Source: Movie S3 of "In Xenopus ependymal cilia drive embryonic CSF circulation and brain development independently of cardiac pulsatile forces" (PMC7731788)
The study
The authors use optical coherence tomography (OCT), a label-free cross-sectional imaging method, to follow the brain ventricles and the cerebrospinal fluid (CSF) in living Xenopus tropicalis embryos and tadpoles, and test what the heartbeat and motile cilia contribute to CSF movement.

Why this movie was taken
It extends the description of the ventricles to a late stage (stage 49, before metamorphosis) by adding tracer particles. A tadpole held in low-melt agarose is imaged in the mid-sagittal plane before (top panel, "Pre-injection") and after (bottom panel, "Post-injection") polystyrene microbeads in artificial CSF were injected into the third ventricle. Bead diameter was 0.81 or 4.61 µm; which was used here is not stated. No drug or gene knockdown is mentioned. Grey level is OCT signal, not fluorescence; the beads serve as tracers of the fluid. The number at top right (0 to 299) appears to be a frame count. The caption gives 30 fps, without saying whether this is acquisition or playback rate. Scale bars 50 µm.

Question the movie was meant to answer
Does the fluid in the ventricles move at this stage and, if so, in what pattern within and between the compartments?

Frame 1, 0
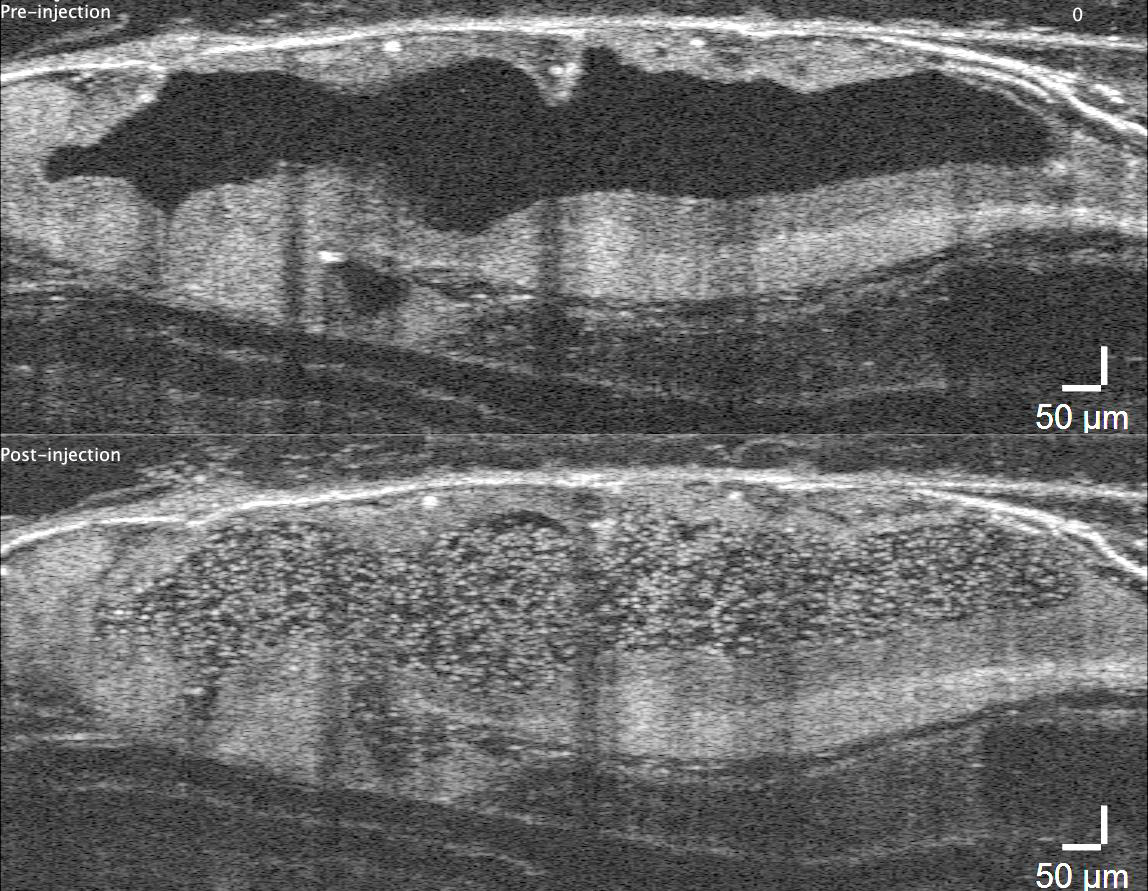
The system is a living tadpole's brain, whose neural tissue encloses connected ventricles filled with cerebrospinal fluid (CSF). From the shape, the forebrain and third ventricle probably lie at the blunt left end, followed by the midbrain ventricle, then the long fourth ventricle of the hindbrain; the wedge of tissue dipping from the roof probably marks the midbrain-hindbrain boundary. In vertebrates generally, choroid plexus secretes much of the CSF, ependymal cells lining the walls beat motile cilia that push the nearby fluid, and each heartbeat can deform the brain and rock the fluid back and forth. These drives should leave different signatures: steady directional streams or vortices from cilia, oscillation from the heart.

Before injection, the CSF scatters almost no light, so the lumen is uniformly dark between brightly scattering walls, and any flow would be invisible. After injection into the third ventricle, beads crowd every compartment back to the tapering end of the hindbrain. The ventricles are therefore open to one another, although injection pressure could have spread the beads as well as natural flow. A thin crescent beneath the midbrain roof holds few beads, perhaps a poorly mixed pocket. One frame cannot show movement; following bead paths will test for flow and for exchange between compartments.

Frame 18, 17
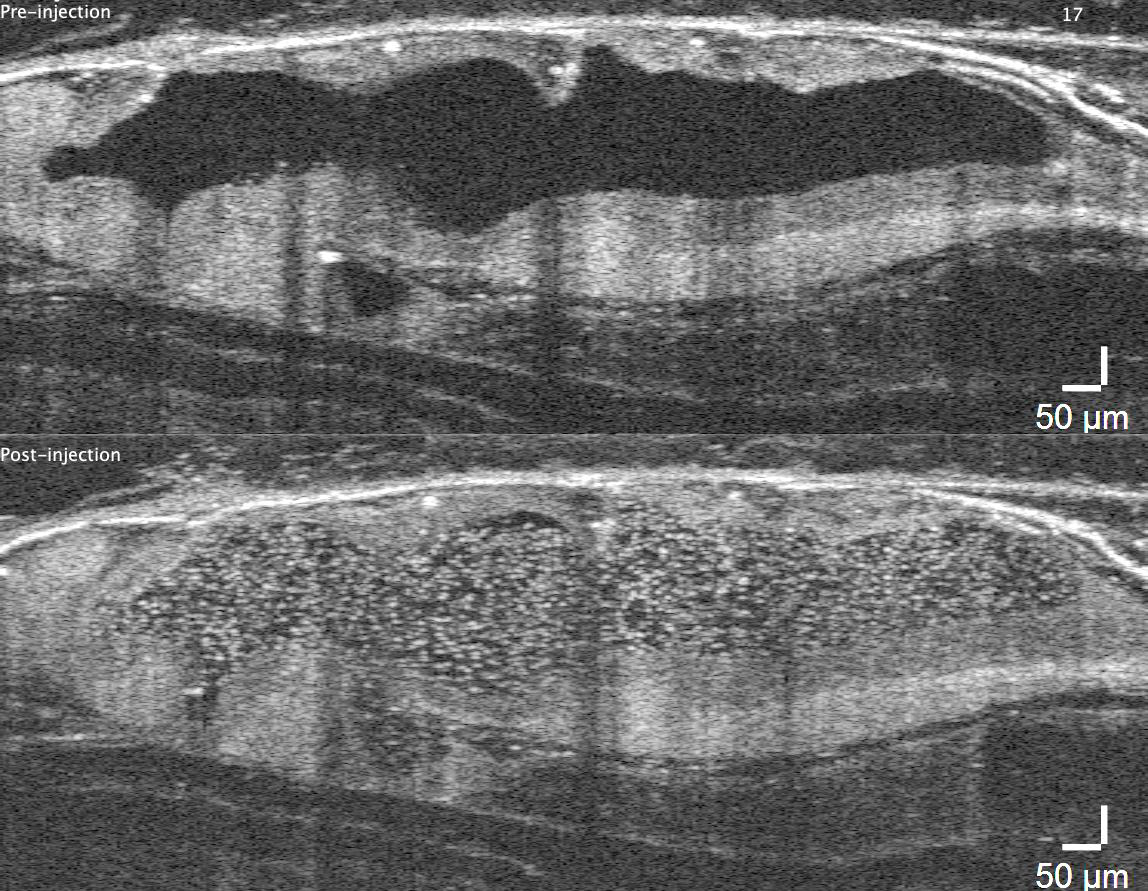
The CSF circulates in an organised pattern, because beads followed from one frame to the next move in steady, opposite streams while the brain around them holds still to within about a micrometre. In the midbrain ventricle they run tailward along the floor at about 3 µm per frame and headward at mid-height at nearly 2 µm per frame. In the hindbrain ventricle they run headward beneath the roof, at 10 µm per frame or more, and tailward along the floor at 4-5 µm per frame. At 30 fps, if that is the acquisition rate, these are roughly 50 to over 300 µm/s, far beyond Brownian motion. By clock 17 the beads have moved so far that the starting pattern cannot be recognised.

The fastest beads lie next to the walls and opposite walls push in opposite directions. That is what polarised ependymal cilia would produce, and it is hard to obtain from a heartbeat, which should rock all the fluid together. Beads just beneath the crescent under the midbrain roof barely creep, so that pocket lies beside the slowest fluid.

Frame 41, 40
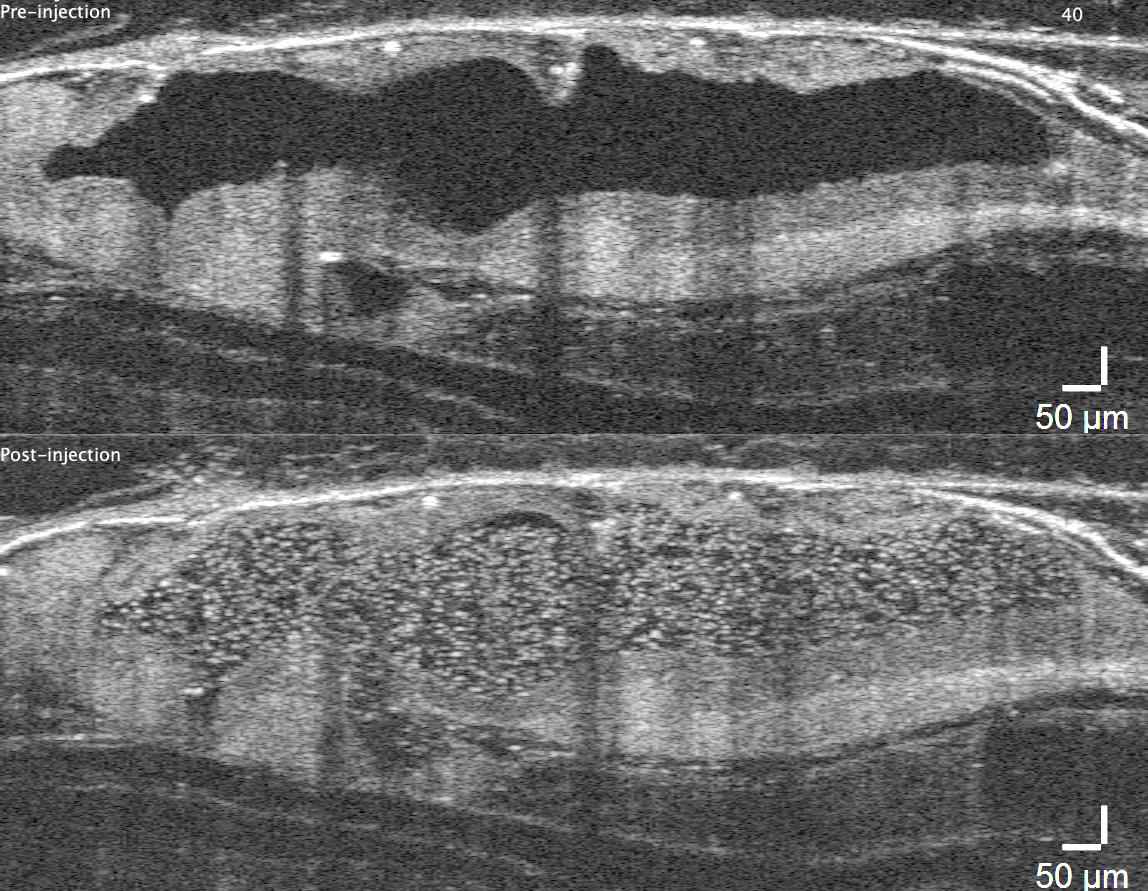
Several circulations share the connected ventricles, and the small bead-poor spot behind the midbrain-hindbrain fold marks the quiet place where streams part. Beads arriving tailward from the midbrain floor pass beneath this spot, the headward hindbrain stream turns down behind it, and some fluid goes back headward into the midbrain at mid-height. At their junction the fluid is almost still, so the spot holds its place from clock 17 to about 25. It then slides roughly 25 µm tailward and toward the floor by about clock 33 and mixes away. It is therefore a parcel released from a stagnation point rather than the centre of an eddy.

The arcs in the midbrain ventricle are real bead paths: the fluid turns headward above and tailward below around a slow centre in the lower half of the chamber. Another small circulation sits in the peak of the hindbrain lumen just behind the fold, rising along the fold and returning tailward beneath the roof. Stable directions favour a ciliary drive. The crescent under the midbrain roof persists.

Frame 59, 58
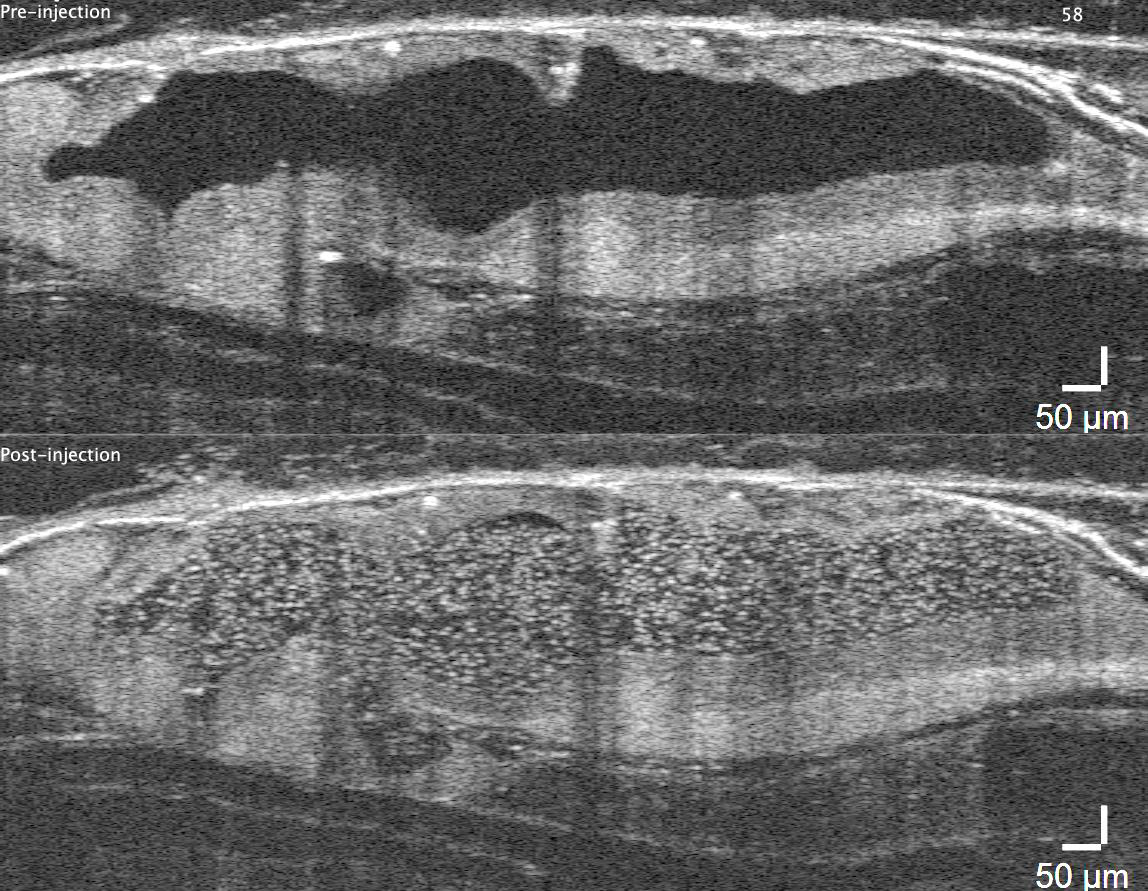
The CSF circulation is in steady state: every stream keeps the direction and speed it had in the preceding interval. The midbrain ventricle still carries beads tailward along its floor and headward above, and the hindbrain ventricle still runs headward under its roof and tailward along its floor. Continuous, direction-true movement needs a continuous source of force at the walls, for which ependymal cilia are the likeliest candidate.

The third ventricle has its own pattern. Beads climb the slanting front wall, turn tailward beneath the roof, and sink in the middle of the chamber, where they meet fluid that has come headward from the midbrain. The chambers keep their density because fluid leaves and enters each at once.

The crescent under the midbrain roof remains nearly free of beads, next to fluid that hardly moves. The dark column between midbrain and hindbrain beads continues through the brain floor, so it is a shadow from overlying tissue. Streams cross it in both directions, so it is no barrier.

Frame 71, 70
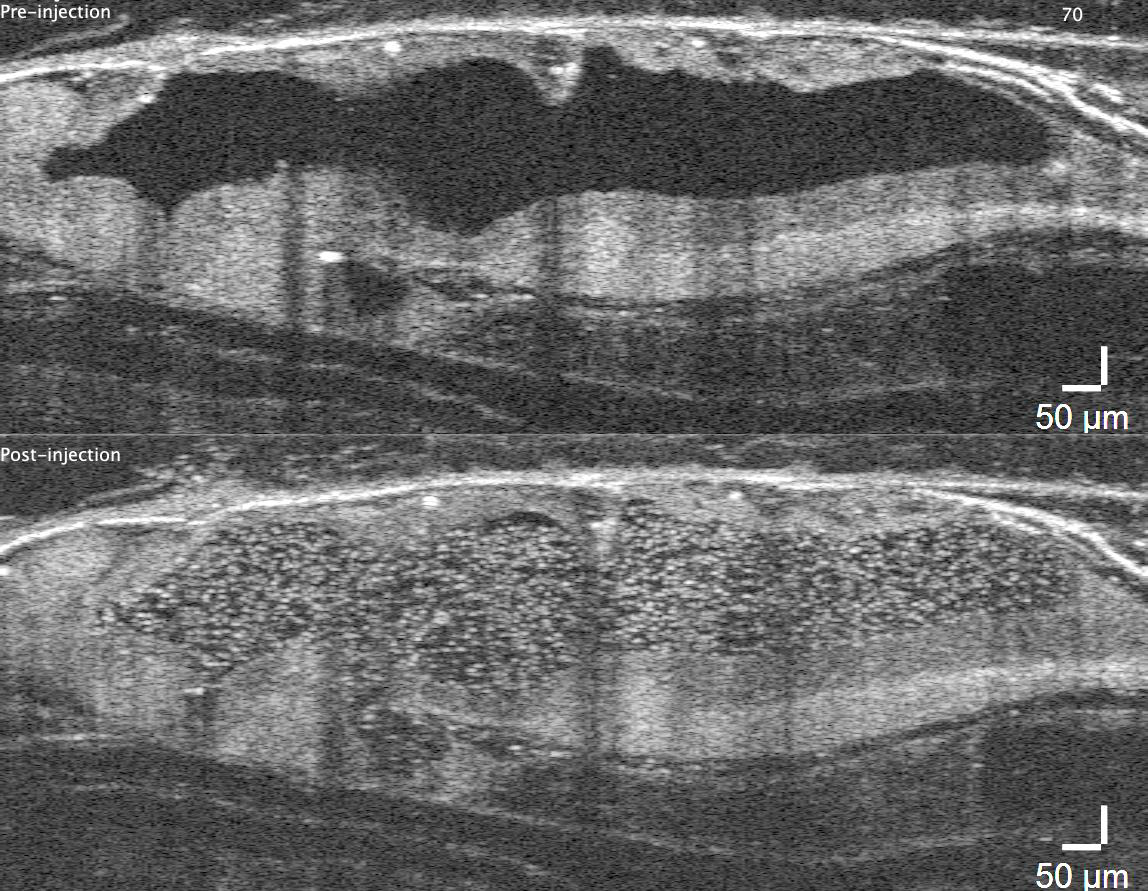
A bright cluster larger than a single bead lets the midbrain circulation show where its streams divide. The cluster is visible in the front half of the midbrain ventricle by about clock 62 and scarcely moves up to clock 70, while finer beads pass around it. Above it, fluid runs headward toward the third ventricle. Below it, a fast jet comes tailward and down from the passage at around 7 µm per frame, and the forward side of the midbrain circulation turns down between them. The cluster therefore sits in the slow fluid where these streams separate, not at the centre of the circulation, which lies farther back and lower in the chamber. It is probably a clump of beads.

The other streams keep their directions, including the headward roof jet and tailward floor stream of the hindbrain. The crescent under the midbrain roof stays bead-poor. The walls hold still, and no reversal of flow gives the signature of a heartbeat rocking the CSF.

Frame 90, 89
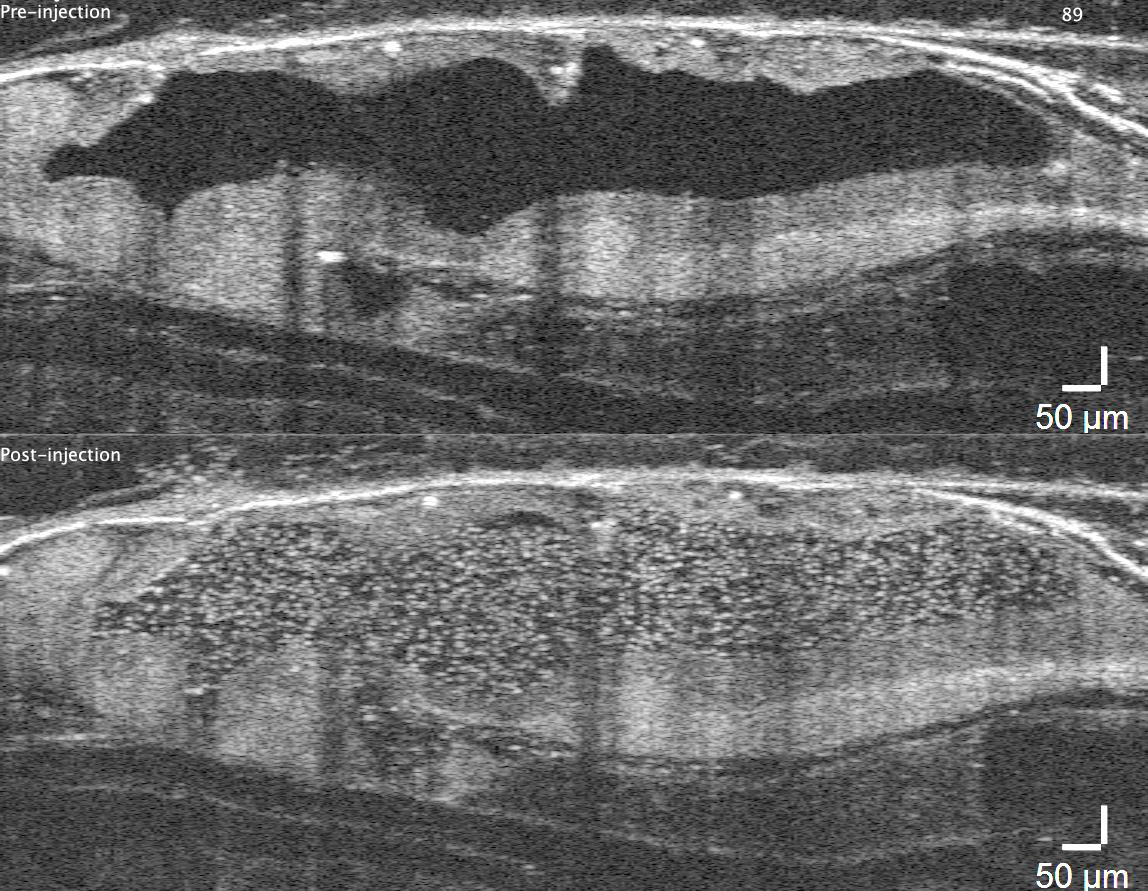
The midbrain circulation takes the bright cluster out of its resting place. The cluster stays put until about clock 72, then is drawn toward the floor and slightly tailward, covering about 45 µm by clock 79 and breaking up as it goes. This is the course expected as fluid from the forward side of the circulation joins the tailward floor jet. Fresh, evenly scattered beads take its place, so the cluster was passing material caught briefly at a stagnation point. The circulation itself persists after it has gone.

In the hindbrain ventricle beads are dim partway along the chamber, and the floor tissue beneath them is dim too. The overlying roof, possibly including choroid plexus, probably attenuates the light there, because bead streams run straight through the dim stretch. The roof jet still goes headward and the floor stream tailward.

The crescent under the midbrain roof persists, and the streams show no reversals that would reveal cardiac rocking.

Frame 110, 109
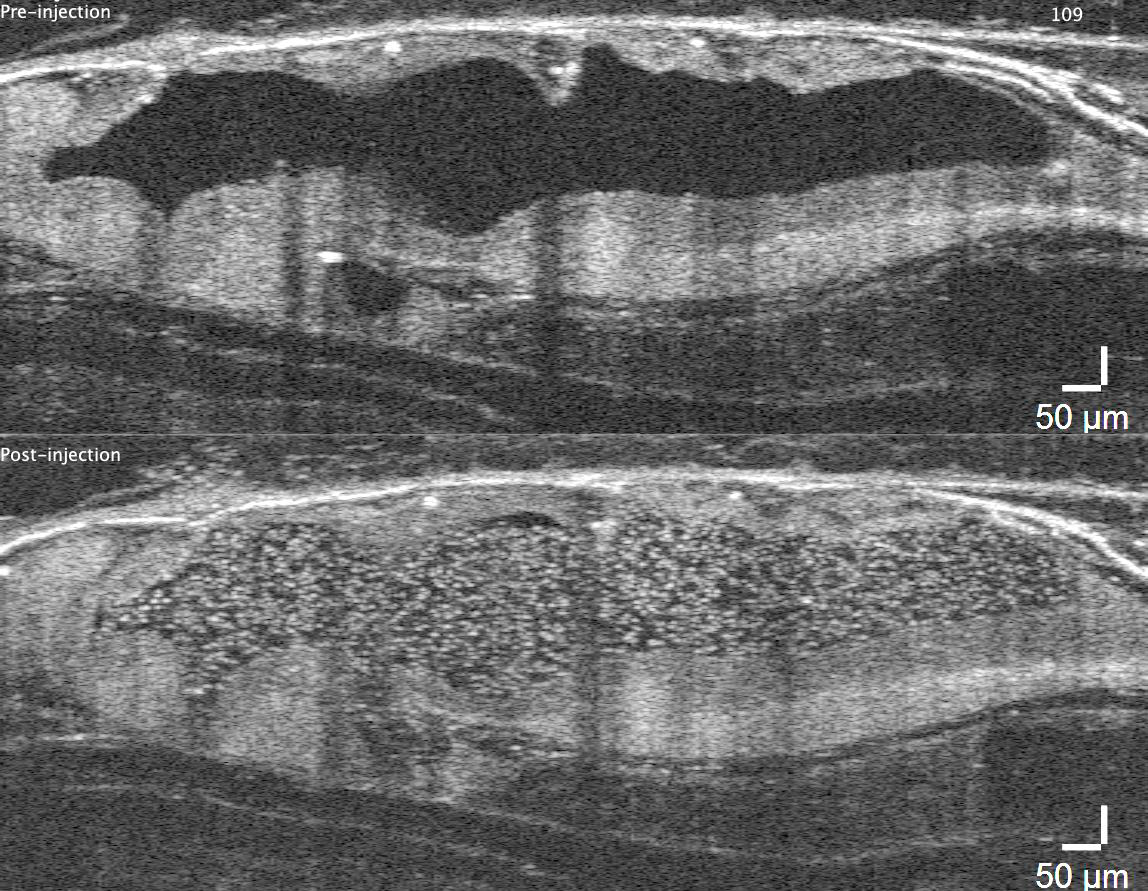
The two-way CSF traffic is present before injection as well as after it. Between clocks 89 and 97, in the uninjected recording, a faint native particle slides tailward along the midbrain floor for about 25 µm, at roughly 3 µm per frame. The injected beads follow the same floor in the same direction at about the same speed. The stream is therefore not a product of injection, and its steady strength after injection points to a continuous drive, most likely ependymal cilia.

After injection, beads pass headward through the upper part of the passage into the third ventricle while others come tailward through its lower part. A similar pair of streams joins midbrain and hindbrain: headward at mid-height, tailward along the floor. The even bead density thus reflects two-way exchange rather than isolated compartments.

The crescent under the midbrain roof persists above almost motionless beads. Any rhythmic heartbeat movement is too small to reverse these streams.

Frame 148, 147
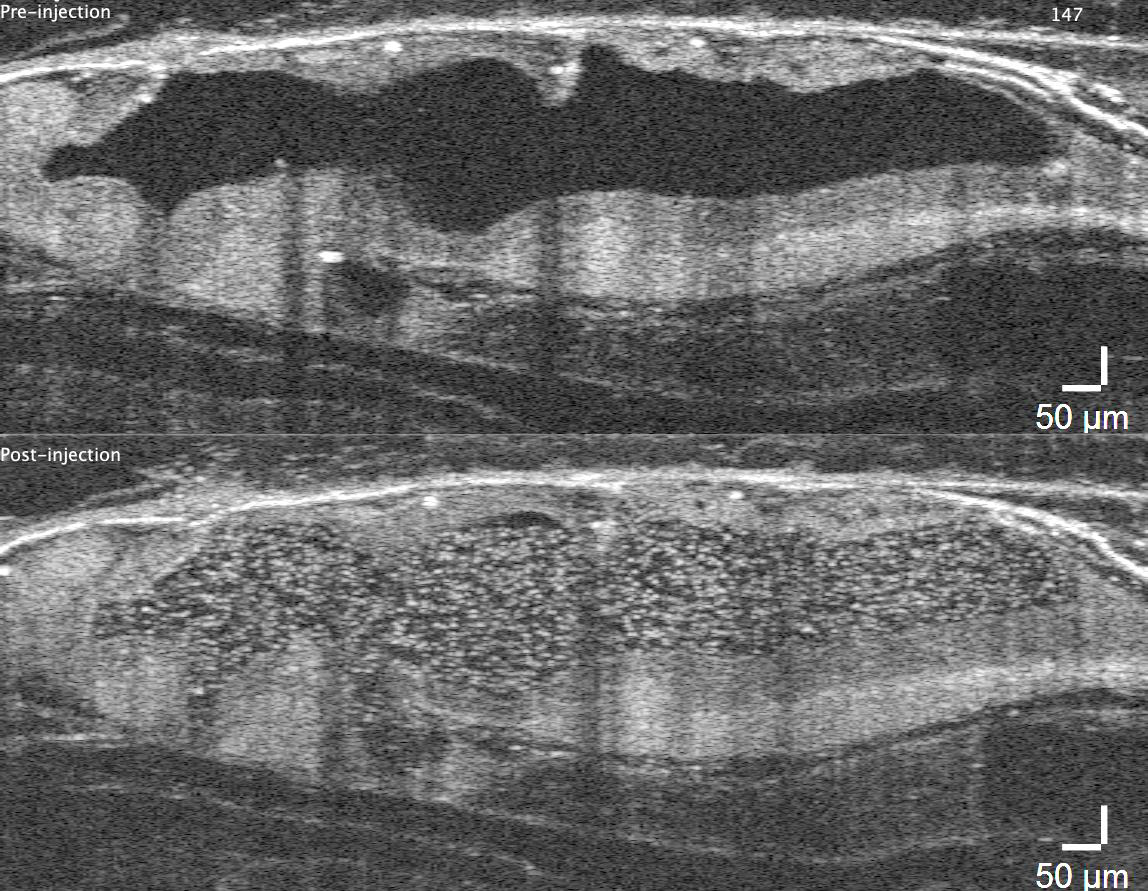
Native CSF runs tailward along the hindbrain floor. In the uninjected recording, a bright native particle, probably cell debris, enters just behind the midbrain at clock 113 and travels about 50 µm tailward by clock 126, at close to 4 µm per frame, without turning back. The bead-loaded fluid moves the same way along this floor after injection, so the beads report a current the animal already had. A heartbeat alone would tend to move a particle to and fro; steady one-way travel close to the wall fits beating cilia better.

After injection, curved rows of beads behind the fold at 147 lie where the headward roof jet turns down and divides. They are drawn out by that turning flow. The bead-poor spot among them is nearer the roof than the one seen at clocks 17-25, so it is a new gap, not the return of a fixed centre.

The other circulations keep their directions, and the crescent under the midbrain roof still holds few beads.

